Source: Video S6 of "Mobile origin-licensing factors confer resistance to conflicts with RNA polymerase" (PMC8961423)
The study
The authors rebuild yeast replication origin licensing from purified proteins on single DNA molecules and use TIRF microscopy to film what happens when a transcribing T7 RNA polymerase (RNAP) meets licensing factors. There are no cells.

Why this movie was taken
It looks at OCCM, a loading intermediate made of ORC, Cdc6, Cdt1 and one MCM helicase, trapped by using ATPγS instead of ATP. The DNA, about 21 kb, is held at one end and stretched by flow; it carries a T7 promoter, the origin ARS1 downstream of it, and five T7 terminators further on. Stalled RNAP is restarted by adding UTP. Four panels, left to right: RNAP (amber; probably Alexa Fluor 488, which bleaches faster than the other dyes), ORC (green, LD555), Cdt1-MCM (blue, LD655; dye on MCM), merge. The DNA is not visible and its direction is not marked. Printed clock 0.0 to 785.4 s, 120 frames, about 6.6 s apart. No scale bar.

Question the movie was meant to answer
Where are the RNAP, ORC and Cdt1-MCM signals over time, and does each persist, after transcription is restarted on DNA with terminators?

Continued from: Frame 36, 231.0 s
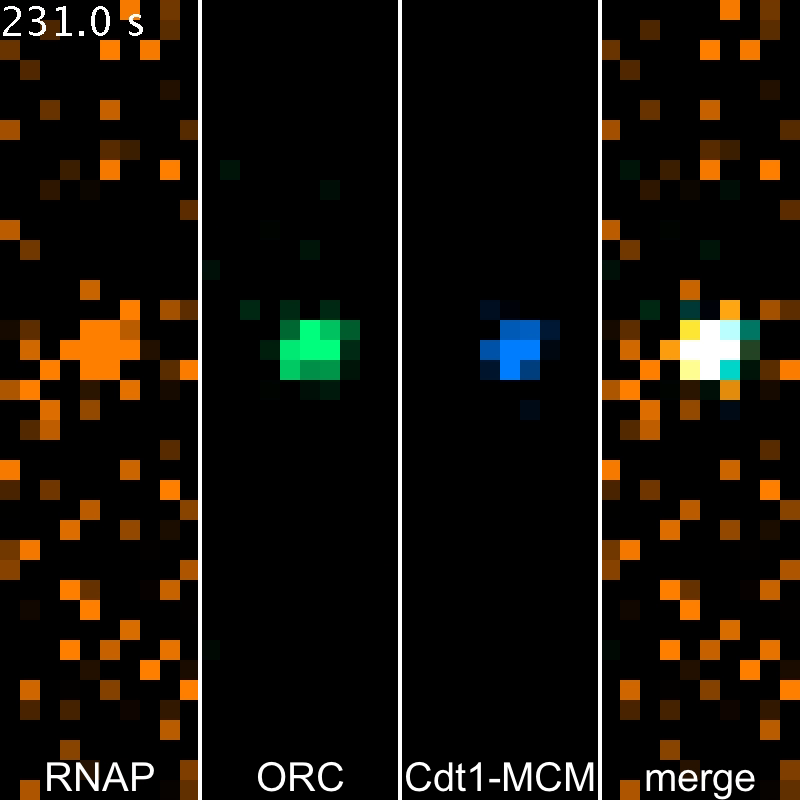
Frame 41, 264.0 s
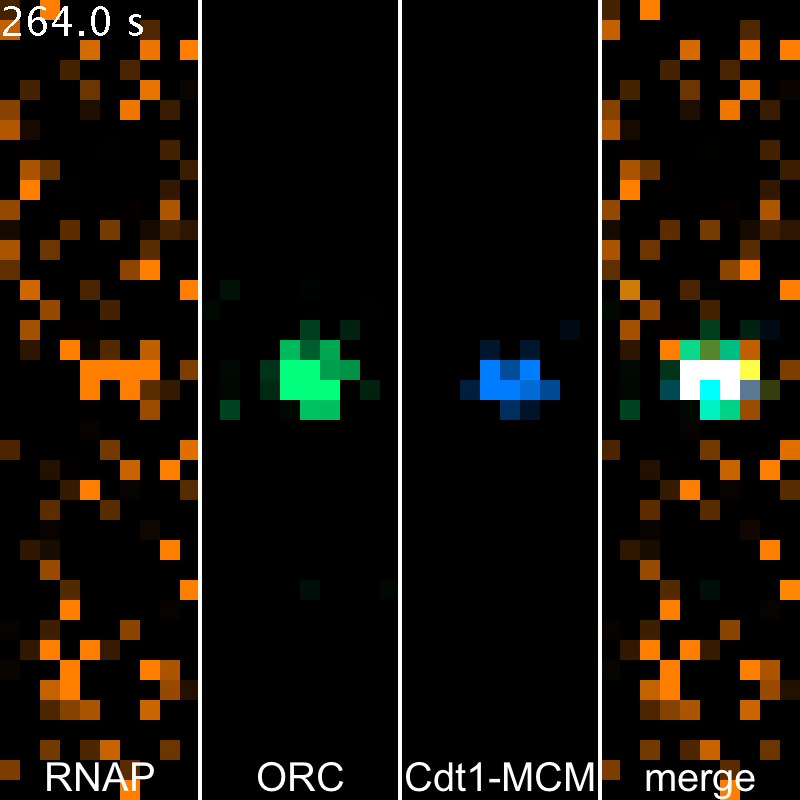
RNAP probably keeps driving OCCM downstream, and the complex still travels as one unit. ORC creeps forward frame by frame, while Cdt1-MCM gains most of its distance in the last step; by 264.0 s both are nearly half a spot width beyond their 231.0 s position. The difference on the way is within localisation error, so it does not show ORC and MCM separating. RNAP lies over them at 264.0 s, having advanced about as far. The displacement since 92.4 s is now about two spot widths without a lasting reversal. This makes random DNA fluctuation a poor explanation, although a slow change in DNA extension remains possible.

RNAP is weak or ragged from 244.2 to 257.4 s, though it never falls fully to background, then partly recovers on the complex, so release is again less likely than dye flicker or noise. MCM dims at 237.6 s and recovers one frame later, while ORC persists throughout. ORC and the helicase therefore probably remain bound to DNA while sliding away from ARS1, with no sign yet of termination or eviction.

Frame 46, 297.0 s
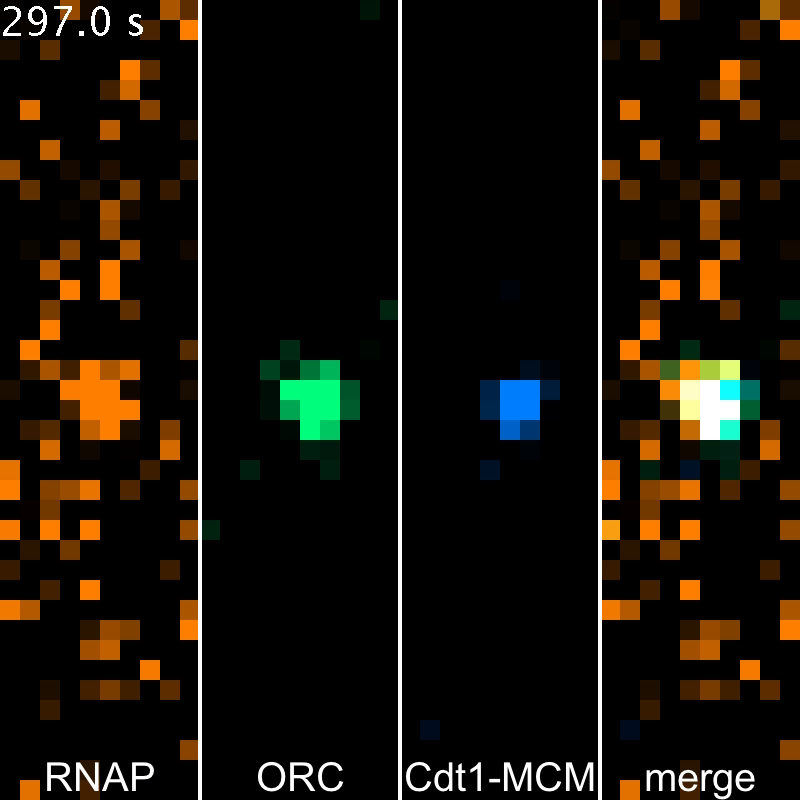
RNAP probably continues to push OCCM downstream, and the intact complex still rides with it. ORC and Cdt1-MCM advance in small steps by a little over a quarter of a spot width in total, close to the pace of the push so far. RNAP overlaps them throughout and ends about as much further along. The complex is now more than two spot widths from its 92.4 s position.

RNAP is the most plausible motor. MCM here lacks Cdc45 and GINS, which other work shows it needs to act as a moving helicase, and ATPγS largely blocks hydrolysis. Unaided sliding should wander both ways, unless the buffer flow that stretches the DNA biases it, which cannot be tested while RNAP is present.

RNAP looks ragged at 270.6 and 283.8 s but compact at 277.2, 290.4 and 297.0 s. Such rapid recovery favours dye flicker or noise over release. MCM also dims at 283.8 s and recovers, so neither termination nor loss of a component is evident.

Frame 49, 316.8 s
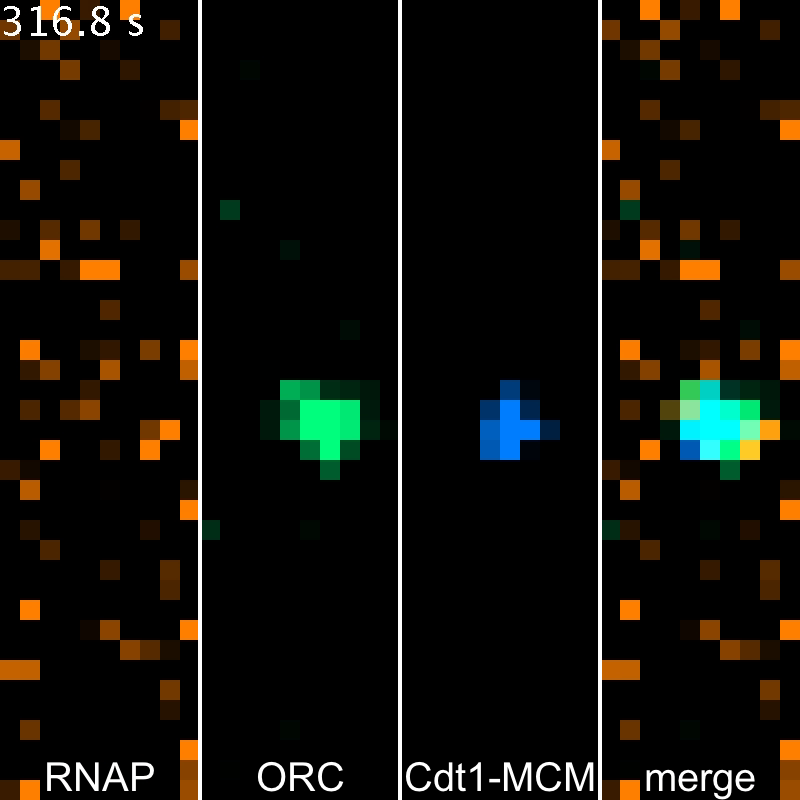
The RNAP signal has dropped out abruptly, yet ORC and MCM keep moving downstream together. The polymerase was a strong, compact cluster at 297.0 s; in the next three frames nothing on the complex rises above background. Earlier weak frames kept some signal and recovered within a few frames, so this looks like true loss of the label from view rather than another fade. It could mean RNAP releasing DNA at a terminator, or bleaching of its fast-bleaching dye.

ORC and Cdt1-MCM shift downstream by about a quarter of a spot width through 316.8 s, in small steps shared by both dyes and at the same pace as while RNAP was visible. That is more than their scatter. The simplest explanation is that RNAP is still there but dark, and still pushing. A released polymerase should leave the complex without a motor, to stop or wander both ways, although brief passive sliding in the same direction is not excluded. Either way, OCCM has not needed a visible RNAP to stay on DNA, probably away from ARS1. When the complex halts will say more about RNAP than the loss of its signal.

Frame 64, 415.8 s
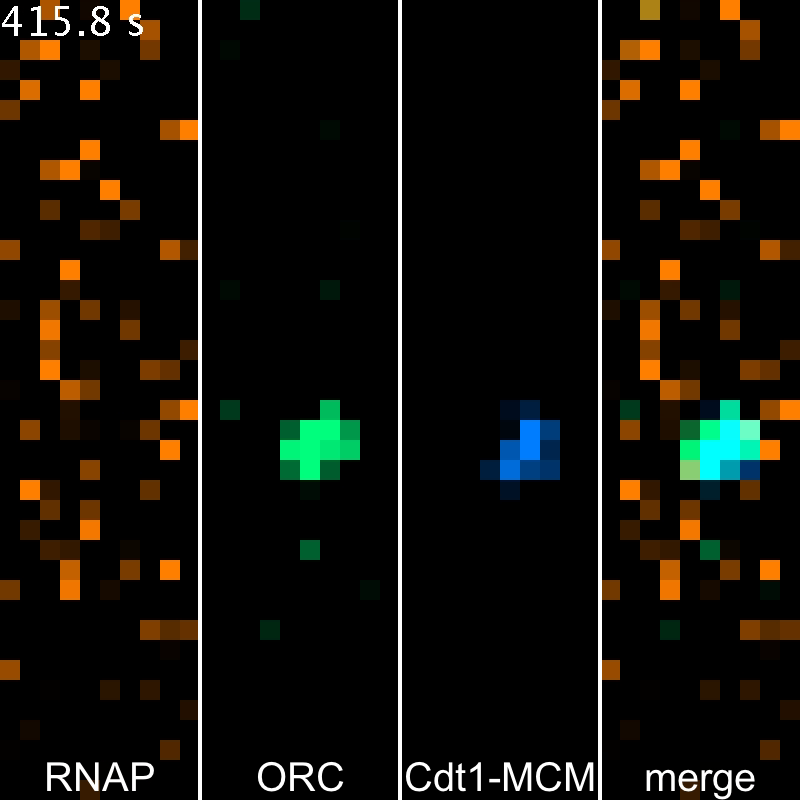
The push has stopped, about 20 to 30 s after RNAP was last clearly seen, while ORC and MCM remain behind together. The complex keeps its earlier pace until about 322 s and then nearly halts: ORC and Cdt1-MCM stay put until 389.4 s and sit about an eighth to a fifth of a spot width further downstream from 396.0 to 415.8 s. At the pace of the push they should have covered about one spot width. No polymerase cluster recurs on the complex, so the dropout was not flicker.

Because travel outlasted the signal, the two probably have different causes: RNAP's dye most likely bleached first, and a dark polymerase went on pushing for several frames. The abrupt halt is then the better sign of RNAP leaving at a terminator, although a dark polymerase that has stalled would look the same. Alternatively RNAP left when its signal did, and the last stretch was passive sliding. The small late shift could be sliding or a change in DNA extension. ORC and MCM have neither returned toward ARS1 nor separated, so whatever holds them on DNA probably survived displacement and does not need a visible RNAP.

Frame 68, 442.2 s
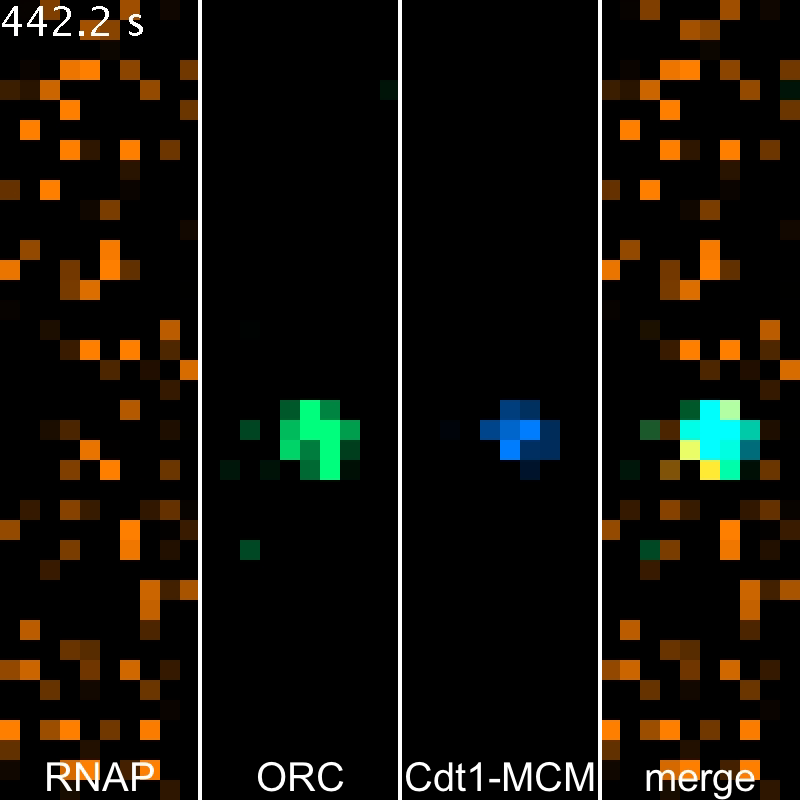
ORC and MCM make no forward progress along the DNA but stay bound together, as expected if the complex has lost its motor. Both hold nearly still through 429.0 s, shift about a fifth of a spot width downstream at 435.6 s, and by 442.2 s have swung back past where they began the interval, ending slightly closer to their starting side. Because the two dyes shift and return together, DNA fluctuation or brief passive sliding probably contributes, rather than localisation error alone, though a single-frame excursion cannot distinguish them.

No RNAP cluster recurs. A few bright pixels touch the complex at 442.2 s but resemble those scattered across the background, so they are not evidence of return. A halt with movement both ways further argues against a dark polymerase still pushing, but a bleached, stalled RNAP remains possible. ORC and MCM persist well away from their starting position, so OCCM's grip on DNA probably does not depend on remaining at ARS1 or on RNAP holding it there.

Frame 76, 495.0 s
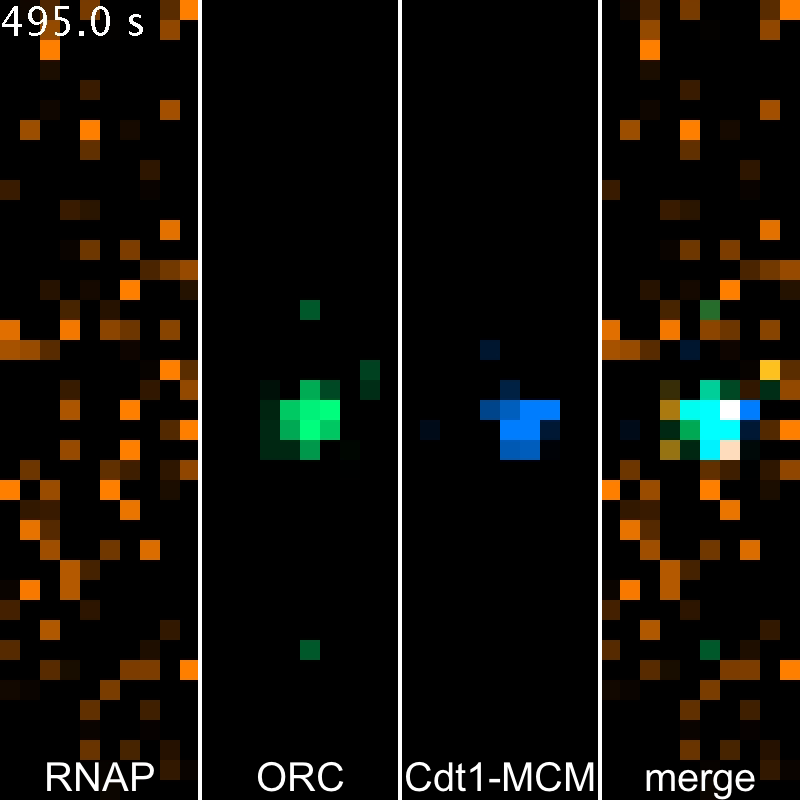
ORC and MCM slide a little back toward where they came from and then rest there, still together, as expected for a complex that has lost its motor but kept its grip. By 462.0 s both have moved about a sixth of a spot width back, continuing the return begun at 442.2 s, and they then only waver around that position through 495.0 s. The pace of the push would instead have carried them more than half a spot width forward. A reversal shared by both dyes fits limited passive sliding or DNA fluctuation. It also suggests that buffer flow alone does not drive the complex steadily one way.

RNAP forms no recurring cluster. The isolated bright pixels touching the complex change from frame to frame like the background. Nearly 200 s without signal still fits release at a terminator. A bleached polymerase parked directly behind the complex would tend to block such a return, so the reversal weakly favours its absence, but the shift is small and does not exclude it.

MCM changes shape and brightness but recovers, and ORC stays with it. Both therefore outlast the visible RNAP, probably because OCCM holds the duplex without needing ARS1, with ATPγS keeping it in this intermediate.

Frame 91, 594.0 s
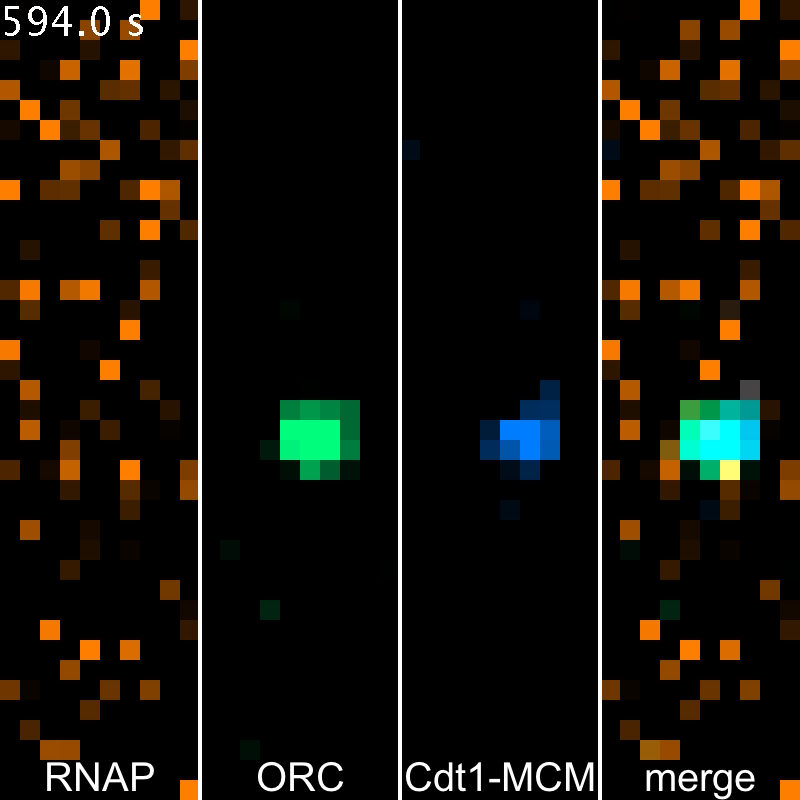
ORC and MCM stay on the DNA as one complex, wavering without any sustained drive. Both shift slightly downstream by 514.8-528.0 s, drift back by 541.2-561.0 s, then move downstream again, ending about a fifth of a spot width beyond their 495.0 s position. The pace of the push would have carried them about one spot width one way. The shared reversals fit fluctuation of the DNA or limited passive sliding of a complex without a motor, and weaken the idea that a dark polymerase is still pushing.

RNAP forms no recurring cluster, now about 300 s after it was last clearly seen; the bright pixels touching the complex change like background. Release at a terminator remains the best reading of the halt, though a bleached, stalled polymerase is not excluded.

MCM looks patchier at 541.2 and 561.0 s, then partly recovers, and ORC stays bright. OCCM, probably displaced from ARS1, therefore shows no sign of falling apart, and its hold on DNA has long outlasted visible RNAP.

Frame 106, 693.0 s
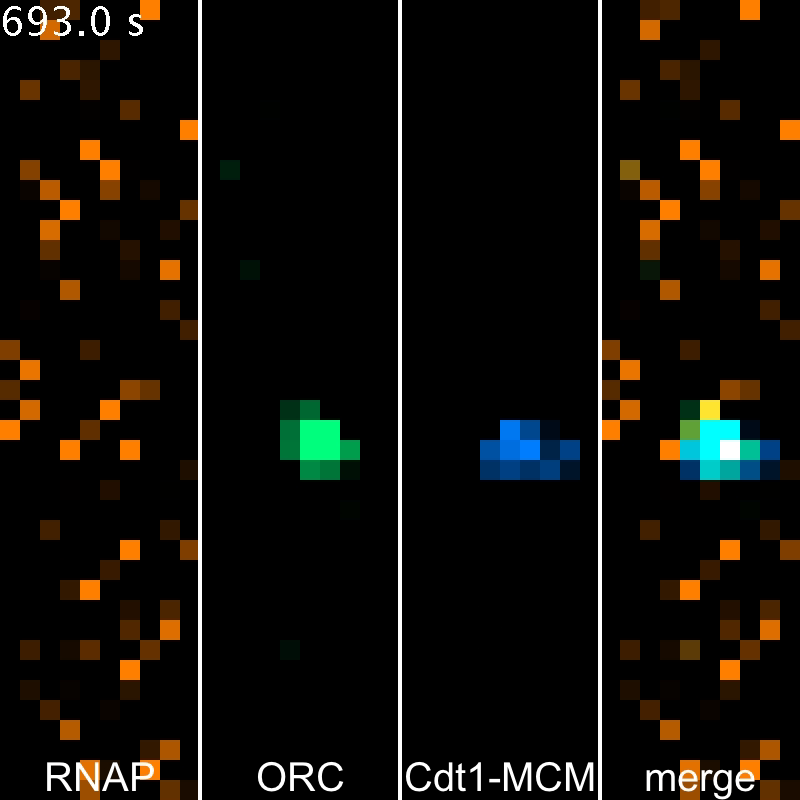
ORC and MCM remain together, gripping the DNA without any motor driving them. Both waver and drift slightly downstream, by roughly a fifth of a spot width on average, although they swing part of the way back at 693.0 s; the pace of the push would have carried them about one spot width. Movement this slow suggests high friction on DNA. In other work with yeast proteins in ATPγS, ORC on non-origin DNA and MCM separated from ORC can both diffuse rapidly, whereas joined ORC-MCM intermediates are mostly slow [PMC7998030]. ORC's sequence-independent contacts alone are therefore an unlikely brake; the combined grip of ORC and the MCM ring in one complex, away from ARS1, is a better guess.

RNAP forms no recurring cluster, nearly 400 s after it was last clearly seen, and the bright pixels beside the complex at 693.0 s look like background. This fits release at a terminator but equally a bleached polymerase that has stalled. At 693.0 s ORC looks smaller and MCM patchier, but both remain within earlier flicker, so there is no evidence that OCCM is losing a component.

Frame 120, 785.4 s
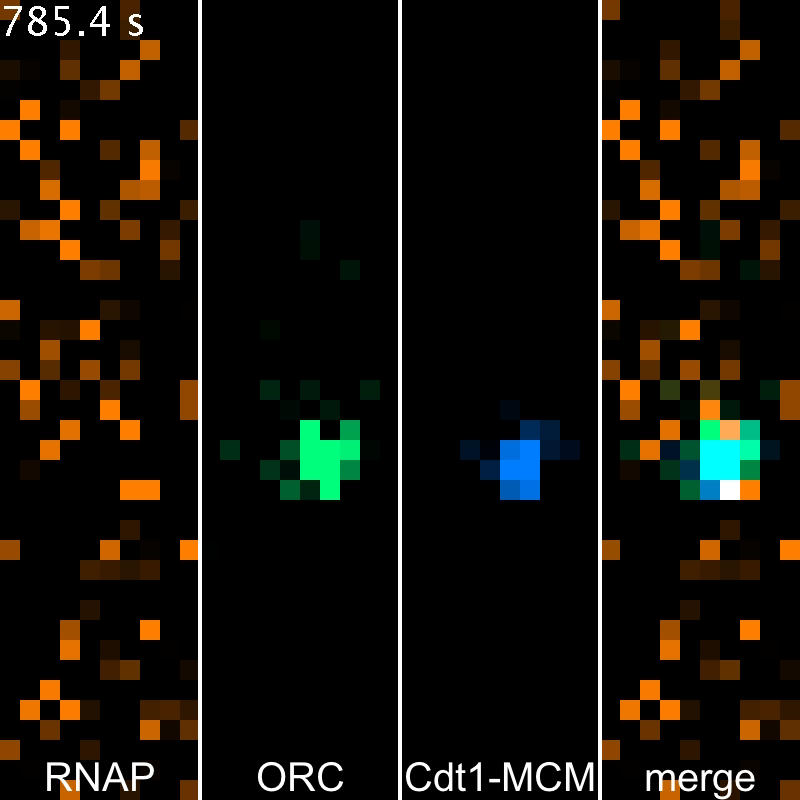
ORC and MCM end the movie still together on the DNA, held there without any visible motor. Both move about a third of a spot width downstream by 739.2 s, swing partly back by 772.2 s, and finish about a fifth of a spot width beyond their 693.0 s position, whereas the pace of the push would have carried them about one spot width one way. Since the halt, the two dyes have wandered together along the DNA, and further over longer times, while hardly moving sideways. That fits slow passive sliding better than stage drift or a bounded fluctuation, though a slow change in DNA extension remains possible. MCM is patchy at 739.2 s but compact again at the end, so it has not been lost.

RNAP forms no recurring cluster; the bright pixels at the complex's edge resemble background. Over the whole movie, RNAP probably pushed OCCM off ARS1, went dark shortly before the complex halted, and then left at a terminator or stalled unseen, while ORC and MCM stayed bound for nearly 490 s after polymerase was last clearly seen. Their persistence suggests OCCM can grip DNA away from the origin, although Cdt1 and Cdc6 retention is not shown directly because neither carries a dye.

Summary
In licensing, ORC and Cdc6 on ARS1 recruit Cdt1-bound MCM. ATPγS traps the resulting OCCM before Cdc6 and Cdt1 would normally leave. T7 RNAP, powered by RNA synthesis, acts as a motor on the same DNA.

At 0 s, RNAP probably lay about one ORC-spot width upstream of co-localised ORC and MCM. It advanced fairly steadily and overlapped them by about 60-75 s. From roughly 85 s, and clearly by 119 s, all three signals travelled one way together, about one spot width every 90 s. RNAP's pace was similar before contact and during the push. ORC and MCM had gone over one spot width by 204.6 s and about two and a half by 316.8 s. The likeliest explanation is that RNAP forced OCCM off ARS1 and slid it along DNA, with short near-pauses.

RNAP was last clear at 297.0 s and lost abruptly. The complex kept the same pace until about 322 s, then nearly stopped. ORC and MCM stayed together to 785.4 s, wandering slowly both ways.

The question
The movie answers this partly. ORC and Cdt1-MCM persistence is clear: they overlap at 0, 118.8, 204.6, 415.8 and 785.4 s, and end nearly three spot widths from their start. RNAP starts behind them, overlaps them during travel (compact at 204.6 and 297.0 s) without passing ahead, and forms no recurring cluster from 303.6 s.

Pushing is well supported by shared one-way motion. It is not proven, because contact, ARS1, the terminators and DNA extension are unseen. RNAP's fate is less certain than its signal suggests: travel outlasted the signal by 20-30 s, further than the complex later moved in any similar time. So the dye probably bleached first, a dark RNAP pushed on, and the halt marks termination or a stall. Release at signal loss followed by passive sliding is less likely but possible. This is one molecule, without a polymerase-free control here.

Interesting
1. OCCM seems a light load. RNAP moved no more slowly while pushing than on approach, and any delay at first contact was too short to resolve. Confidence is moderate for this molecule, low in general. Compare approach and push rates over many molecules, at ARS1 and at non-origin sites, using brighter RNAP dyes.

2. OCCM is slow but not fixed after the push. ORC and MCM wandered together along the DNA, forward and back, over roughly two thirds of a spot width from 330 to 785 s. Other work finds ORC-MCM intermediates mostly slow, although ORC off origins or MCM separated from ORC can diffuse fast [PMC7998030], so the combined grip may be the brake. Confidence is moderate for low mobility, low for its cause. Measure diffusion on doubly tethered DNA at different salt concentrations, with ORC DNA-binding mutants and with MCM lacking ORC.

3. A displaced intermediate may still be usable. ORC and MCM moved and stayed as one unit, so transcription might relocate licensing instead of erasing it. Confidence is low: Cdc6 and Cdt1 are unlabelled and ATPγS blocks completion. Label both, then repeat in ATP and look for a second MCM and salt-resistant double hexamers at the new site.

